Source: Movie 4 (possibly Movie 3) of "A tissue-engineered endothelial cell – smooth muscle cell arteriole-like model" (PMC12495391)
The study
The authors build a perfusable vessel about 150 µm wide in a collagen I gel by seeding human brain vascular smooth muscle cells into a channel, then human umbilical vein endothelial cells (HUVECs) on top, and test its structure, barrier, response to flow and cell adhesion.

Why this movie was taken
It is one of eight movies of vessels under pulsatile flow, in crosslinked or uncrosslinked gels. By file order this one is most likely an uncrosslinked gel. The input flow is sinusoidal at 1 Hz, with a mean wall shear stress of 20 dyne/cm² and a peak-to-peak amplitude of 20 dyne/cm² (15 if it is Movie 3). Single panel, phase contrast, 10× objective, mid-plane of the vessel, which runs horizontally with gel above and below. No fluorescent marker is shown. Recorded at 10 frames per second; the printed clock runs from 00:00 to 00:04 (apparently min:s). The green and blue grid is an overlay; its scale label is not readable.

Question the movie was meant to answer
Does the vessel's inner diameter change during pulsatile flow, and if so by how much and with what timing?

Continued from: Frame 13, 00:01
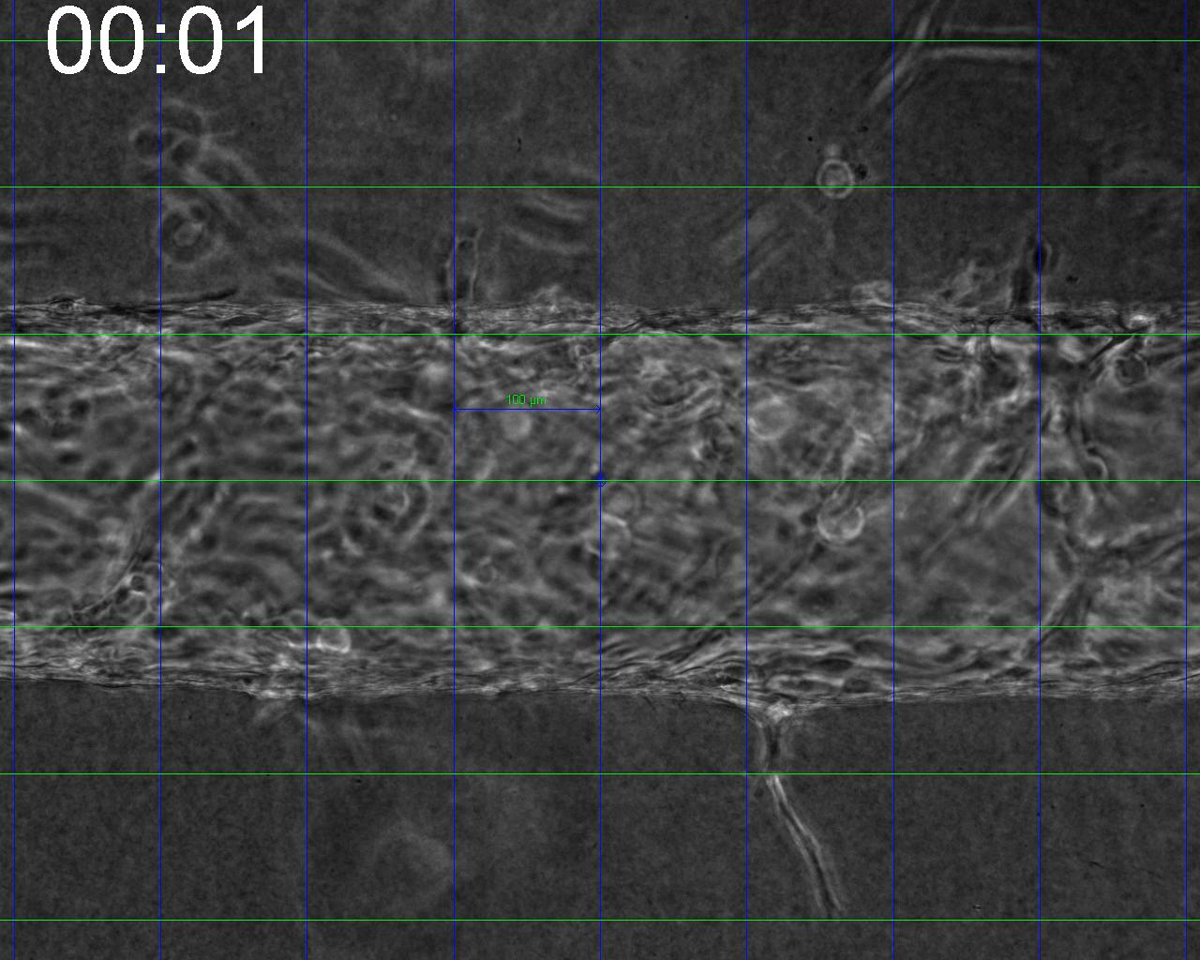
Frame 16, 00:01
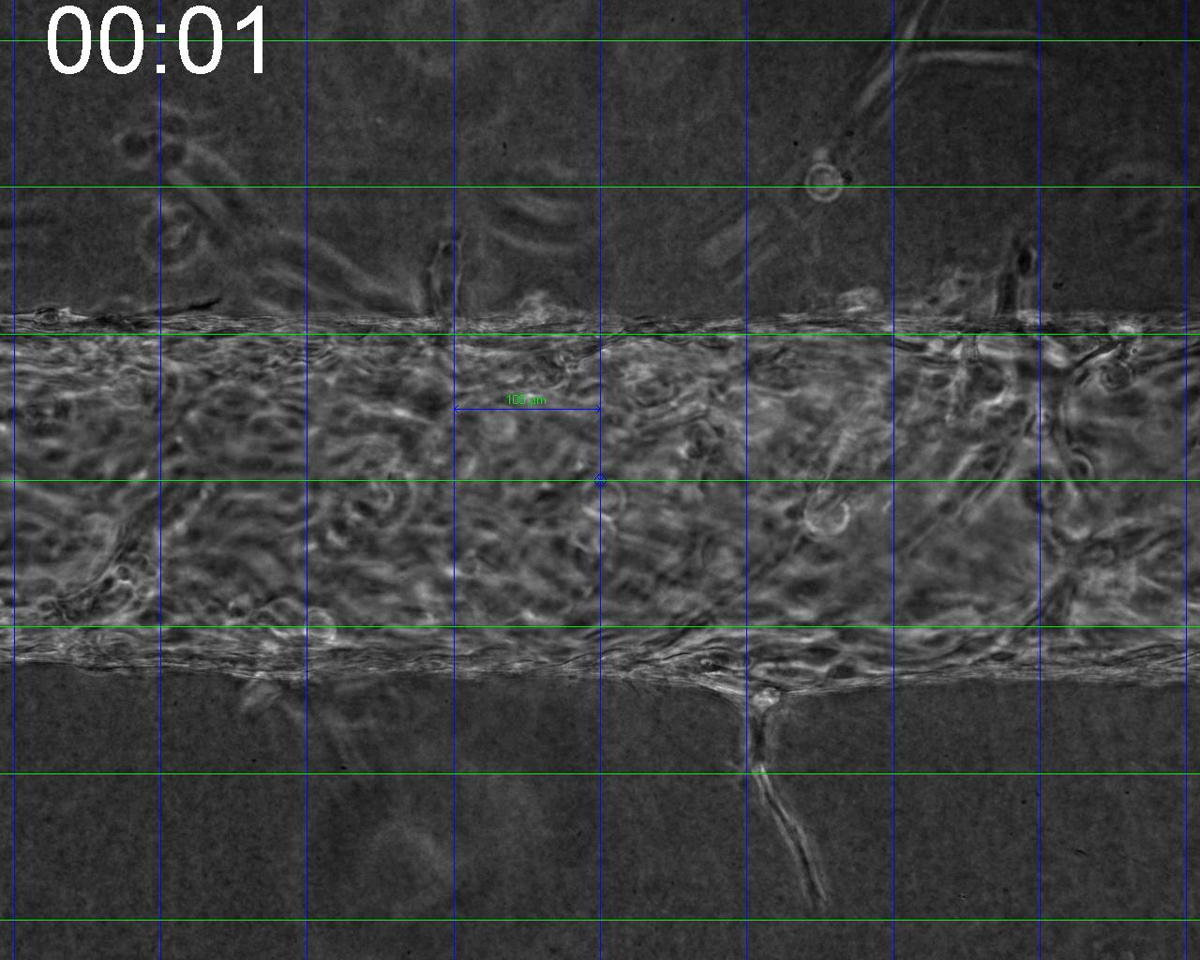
The vessel has passed its second peak and is recoiling again. The wall lingers near its widest for about a tenth of a second, then both sides move toward the lumen, and wall-to-wall width falls by roughly 7%. This closely matches the first beat's early recoil. Such repeatability favours energy stored elastically in cells and collagen over active smooth muscle contraction, with no obvious fatigue or stiffening. The pause is probably the rounded crest of the pulse, so it does not by itself establish a viscous lag.

The collagen rebounds too: the sprout's base moves inward slightly further than its tip, so the compressed gel between them begins to re-expand, while the rounded cell in the upper gel moves inward a little under half as far as its wall.

Wall and gel cells slide back along the axis together, by more than the upper wall moves inward but less than the lower wall. The anchored cell travels with the wall, and the pale round body fades again with narrowing, as in the first beat.

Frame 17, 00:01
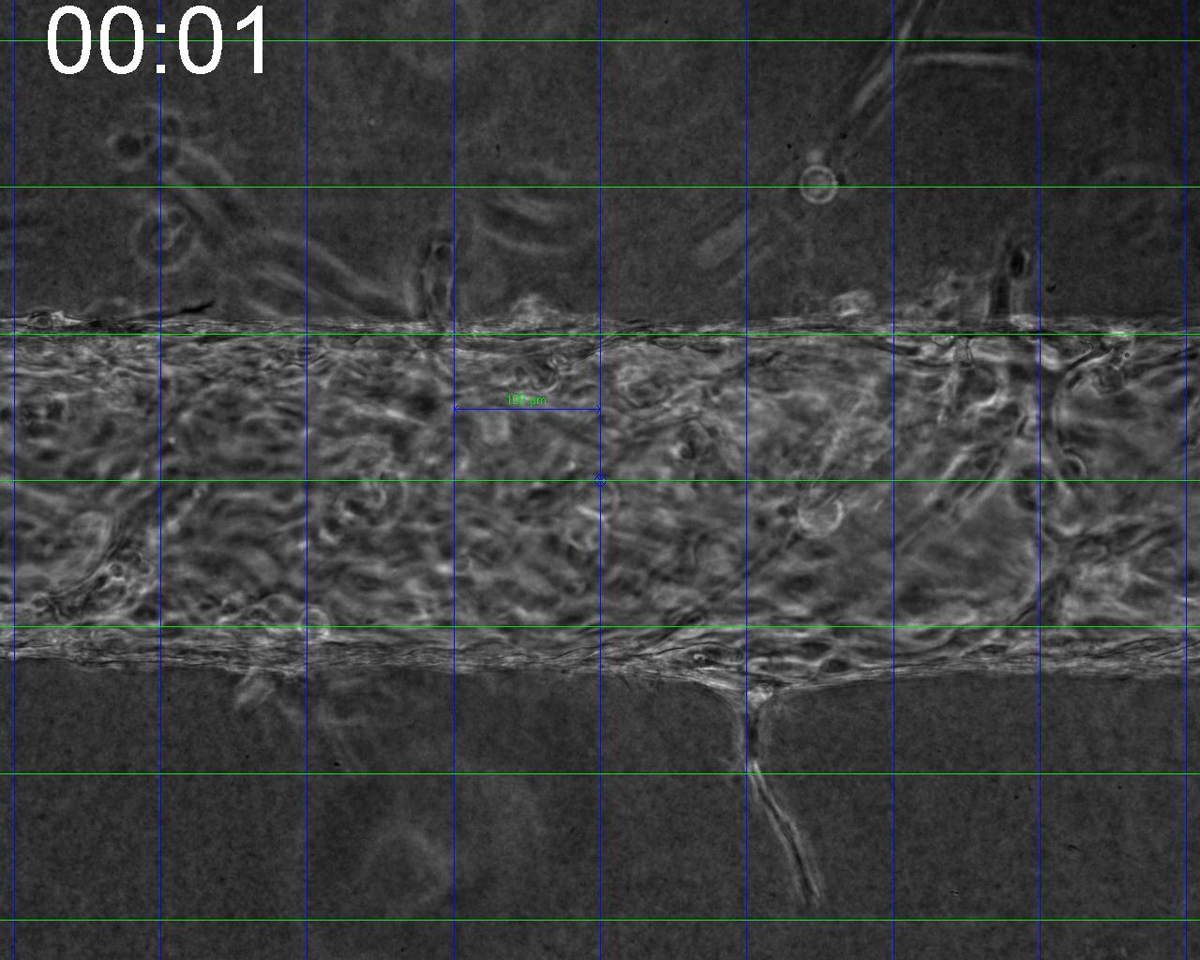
The vessel is still recoiling in its second beat: both walls move toward the lumen, and wall-to-wall width drops by roughly another 3%. With the earlier loss of about 7%, roughly 70% of this beat's stretch has been returned, much as in the first beat. That again fits elastic cells and collagen unloading as pressure falls, with no sign of smooth muscle actively constricting.

The swing matters for the endothelium. At a fixed flow, shear varies with about the inverse cube of diameter, so a 10% wider lumen would lower it by about a quarter. Because this vessel probably widens as flow rises, HUVECs may feel a smaller shear pulse than a rigid tube would give.

The lower wall moves more on both sides of the sprout than at its base, which supports tethering of the wall by the sprout. The sprout's base and tip move inward by similar small amounts, so nearby gel travels nearly as a block in this step. Wall and gel cells still slide back along the axis together.

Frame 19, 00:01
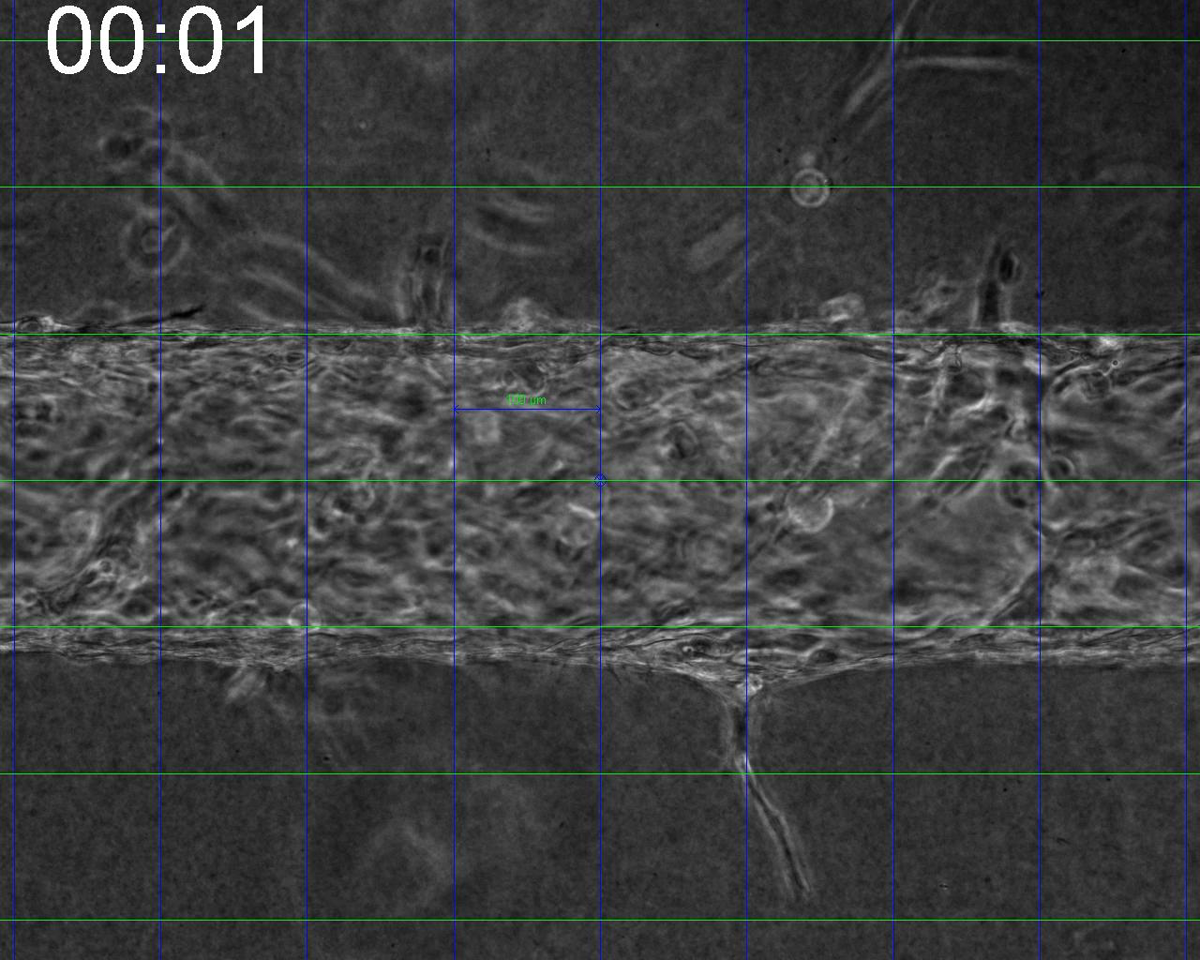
The vessel is nearing the end of its second recoil: both walls move further toward the lumen, at a fairly steady pace, and wall-to-wall width falls by roughly another 4%, to about 228 µm. The losses in this beat now nearly equal the roughly 16% gained from the last low. The tube is again close to that low and about 10 µm narrower than in the first frame, which caught the vessel already opening. Two beats with no residual widening argue against marked creep or lasting damage in cells or collagen, although slow drift would need more cycles to detect. The low point is not yet certain, and active smooth muscle constriction is still not needed to explain the speed.

The sprout's base moves inward about one and a half times as far as its tip, so the collagen between them is still re-expanding, and the cone at its base deepens again as the wall on either side retreats further. Wall and gel cells still slide back along the axis together, and the longer process beside the anchored cell sharpens again, as in the first recoil.

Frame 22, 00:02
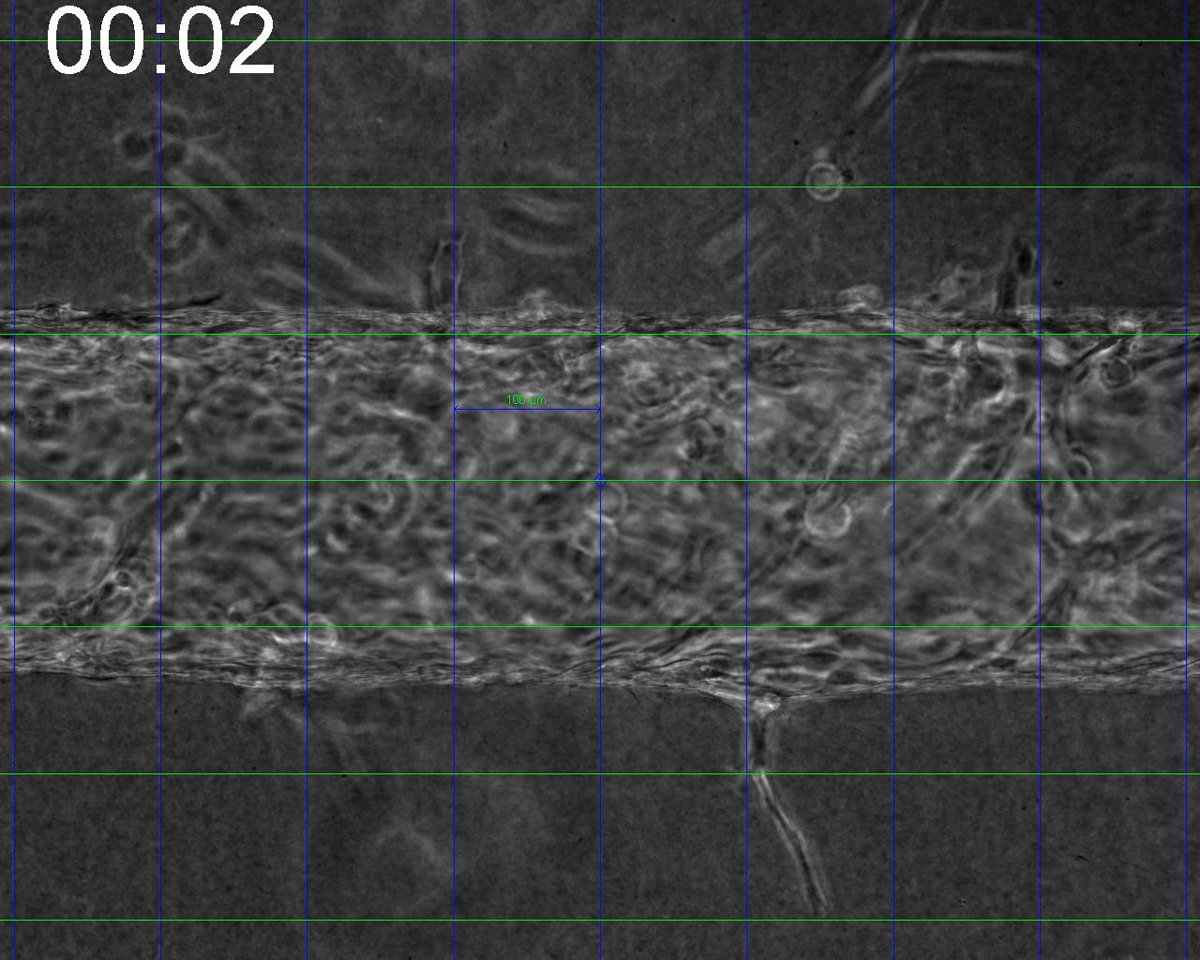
The vessel has reached the low point of its second beat and begun a third distension. The width barely differs between two frames that fall on either side of the low, then the walls part and wall-to-wall width grows by roughly 11–12%. The turnaround comes about one second after the last, so the wall keeps time with the 1 Hz pulse, as expected of passive loading of cells and collagen.

Opening starts gently, and most of the widening falls in the last tenth of a second. This repeats the steep upstroke of the previous beat, making random frame timing a less likely cause. A non-sinusoidal pressure pulse or a wall softer near its narrowest remains possible. The wall does not truly stop at its narrowest: cells still slide slightly along the axis between those two frames.

Axial sliding is small as the walls first part, about 2 µm, and then becomes large, so it trails the widening rather than moving rigidly with it. The sprout's base moves outward further than its tip, again compressing the collagen between them, and the longer process beside the anchored cell blurs as the vessel widens.

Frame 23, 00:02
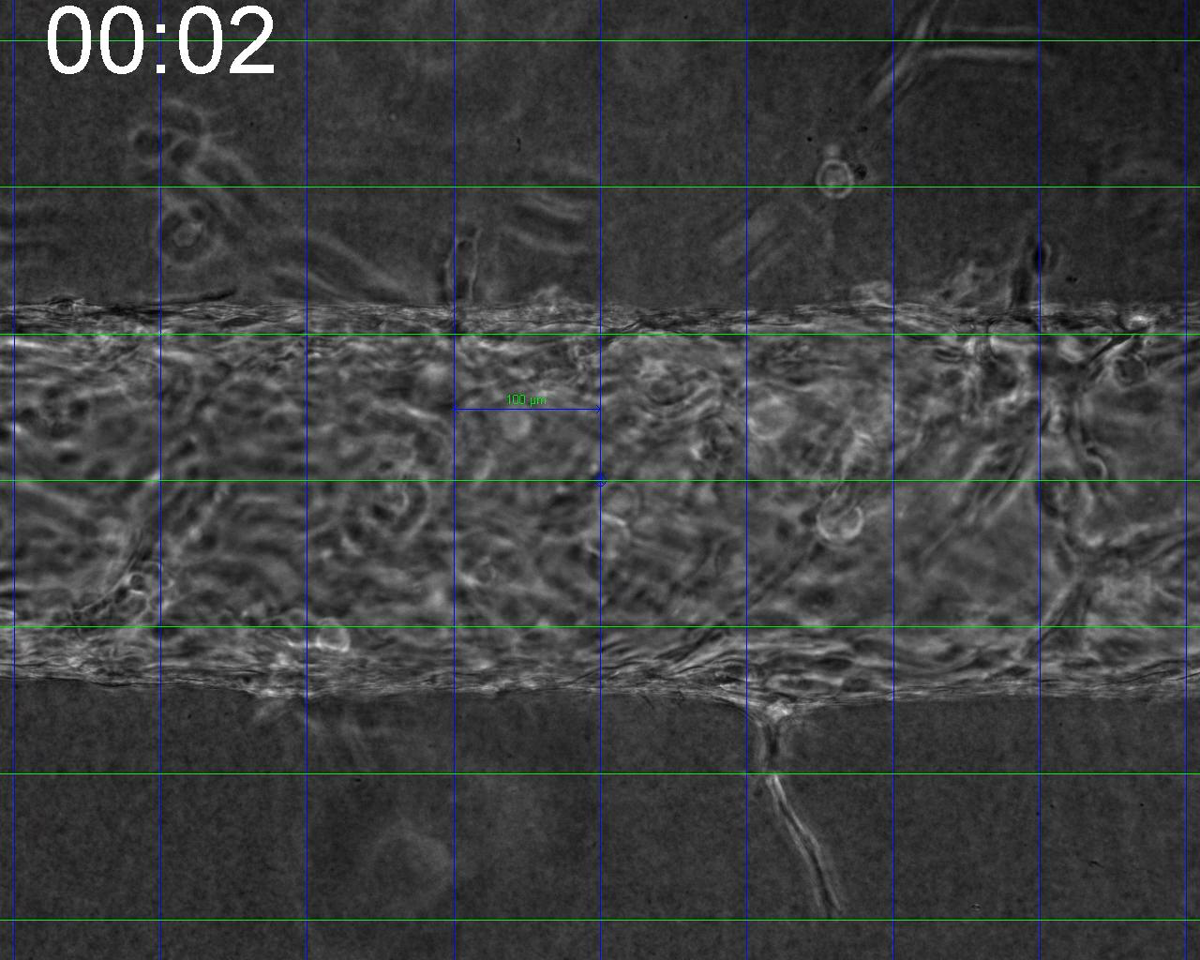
The vessel is still distending in its third beat, but more slowly: both walls move outward and wall-to-wall width grows by roughly 3–4% beyond the earlier 11–12%. The total is close to the previous beat's stretch, so wall and collagen are still yielding by about the same amount per pulse. This fits elastic loading under rising pressure; smooth muscle tone may set the stiffness but need not change within the beat.

The rounded cell in the upper gel moves outward about two-thirds as far as its wall, so strain again fades with distance. That is a larger share than during early recoil, so the deeper gel may still be catching up with the wall. The sprout's base and shaft shift outward by similar small amounts, so compression of the gel between base and tip is not clear this time.

Wall and gel cells slide along the axis by about 9 µm, roughly one and a half times the lower wall's outward movement and three times the upper's. Because sliding began late and continues as widening slows, axial motion probably lags distension. The pale round body reappears near the anchored cell for a third beat, again favouring wall movement through focus over a newly arrived cell.

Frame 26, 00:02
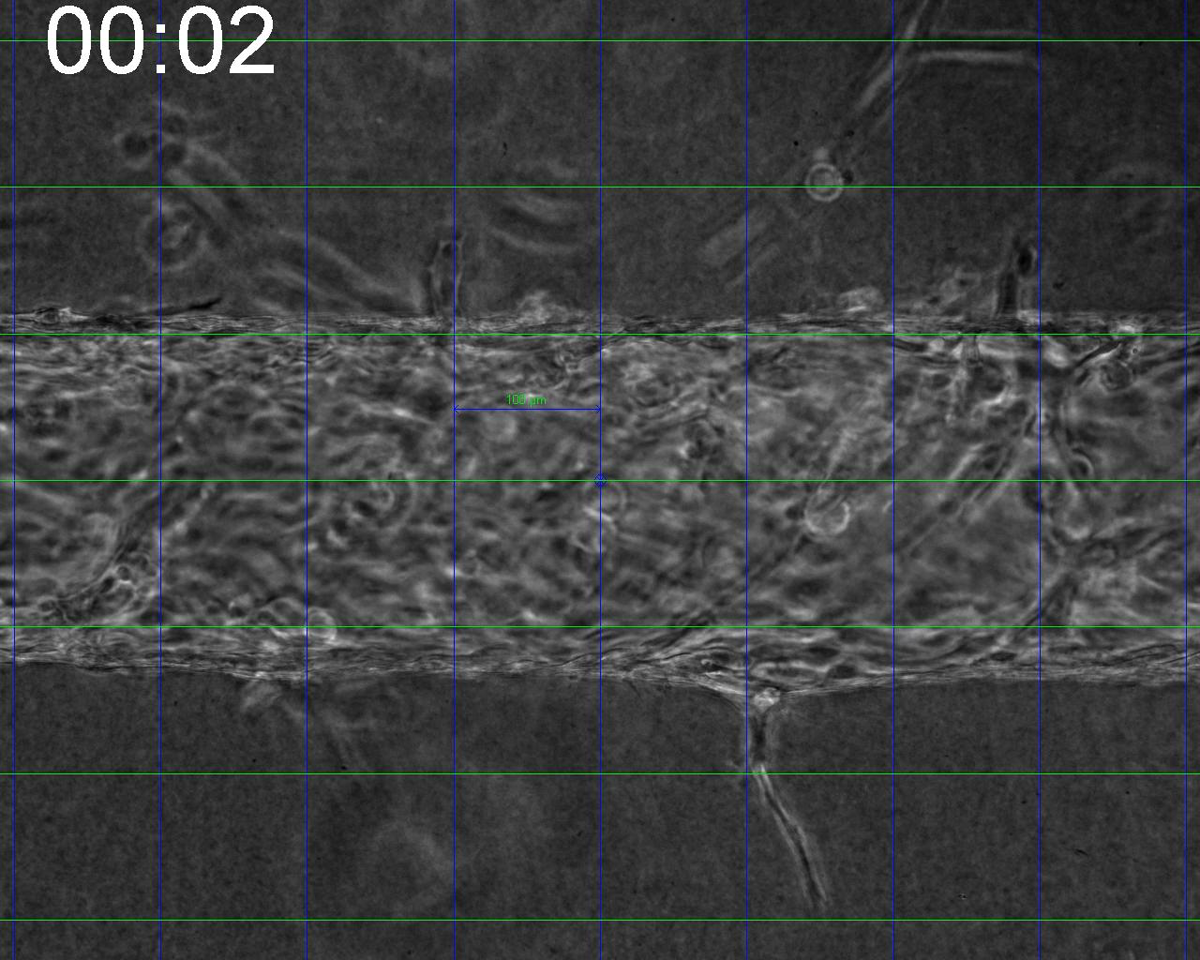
The vessel has passed its third peak and is recoiling. The wall stays near its widest for about a tenth of a second, then both sides move toward the lumen and wall-to-wall width falls by roughly 6–7%, much like the first two beats. Three similar returns strengthen the case for elastic cells and collagen unloading, with no visible fatigue and no need for smooth muscle contraction.

The narrowing is split about evenly between the two tenths of a second after the pause. During the pause itself, wall and gel cells slide almost 2 µm further forward along the axis while the width is already slightly falling. This supports axial motion lagging the diameter change, perhaps through slower loading of the whole gel.

The rounded cell in the upper gel moves inward a little under half as far as its wall. The sprout's base and tip retreat by similar amounts, so the gel between them shows little re-expansion here. The pale round body fades again.

With the scale bar at 100 µm, the vessel is about 263 µm across its outer walls at the peak and 246 µm here, well above the nominal 150 µm.

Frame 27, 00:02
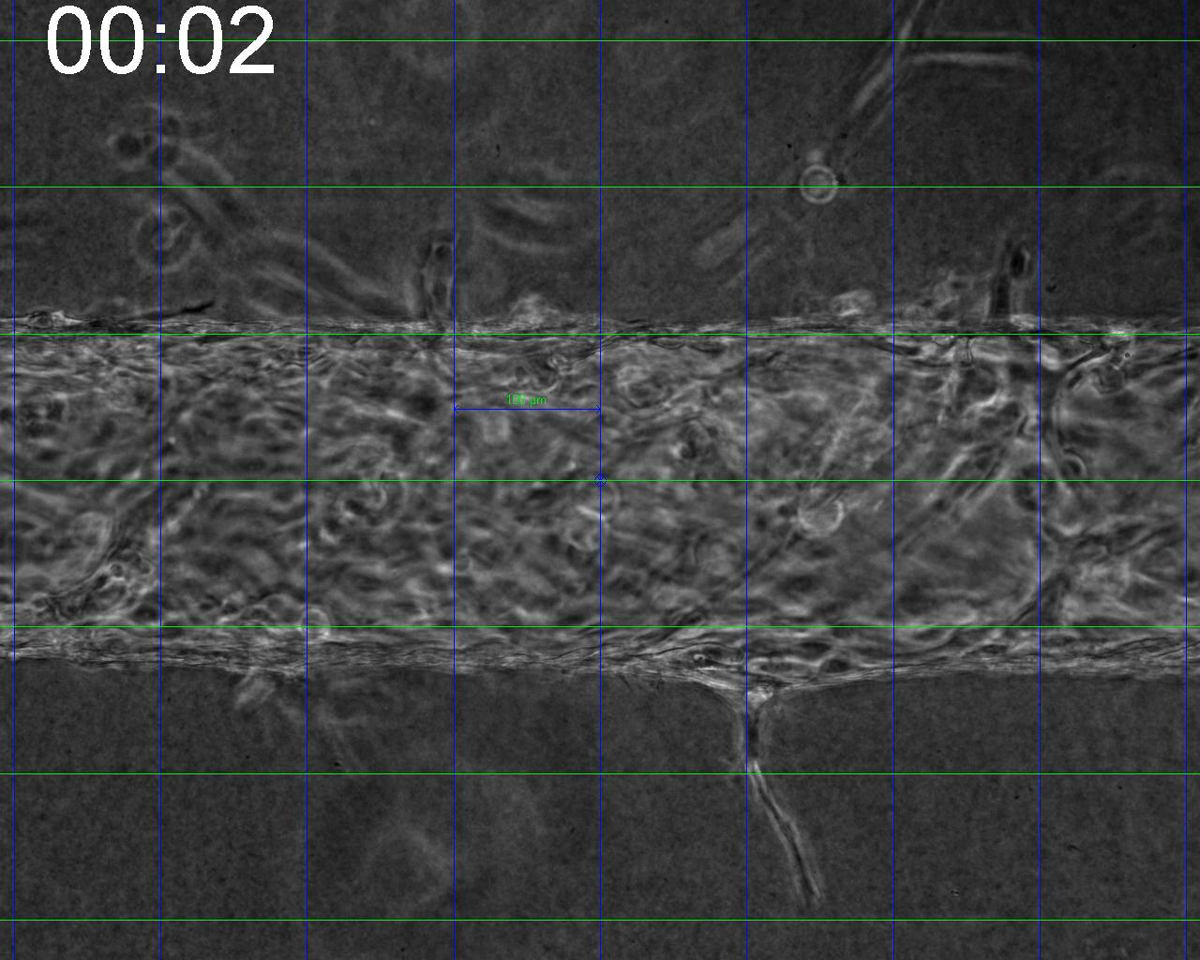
The vessel is still recoiling in its third beat: both walls move toward the lumen, and wall-to-wall width drops by roughly another 3%, matching this stage of the second beat. Together with the earlier 6–7%, about two-thirds of this beat's stretch has been returned, so the pattern still fits elastic cells and collagen unloading as pressure falls.

These widths are measured across the outer walls, so they probably understate what the HUVECs feel. A wall that keeps its volume must thicken as it narrows, so the lumen, and the endothelium lining it, would change by a somewhat larger percentage.

The sprout stays anchored, its base and tip moving inward by similarly small amounts, so the gel between them shows little re-expansion. The rounded cell in the upper gel now moves inward by at least half as much as its wall, more than in the preceding interval, so strain may reach deeper gel slightly late. Axial sliding continues alongside the narrowing.

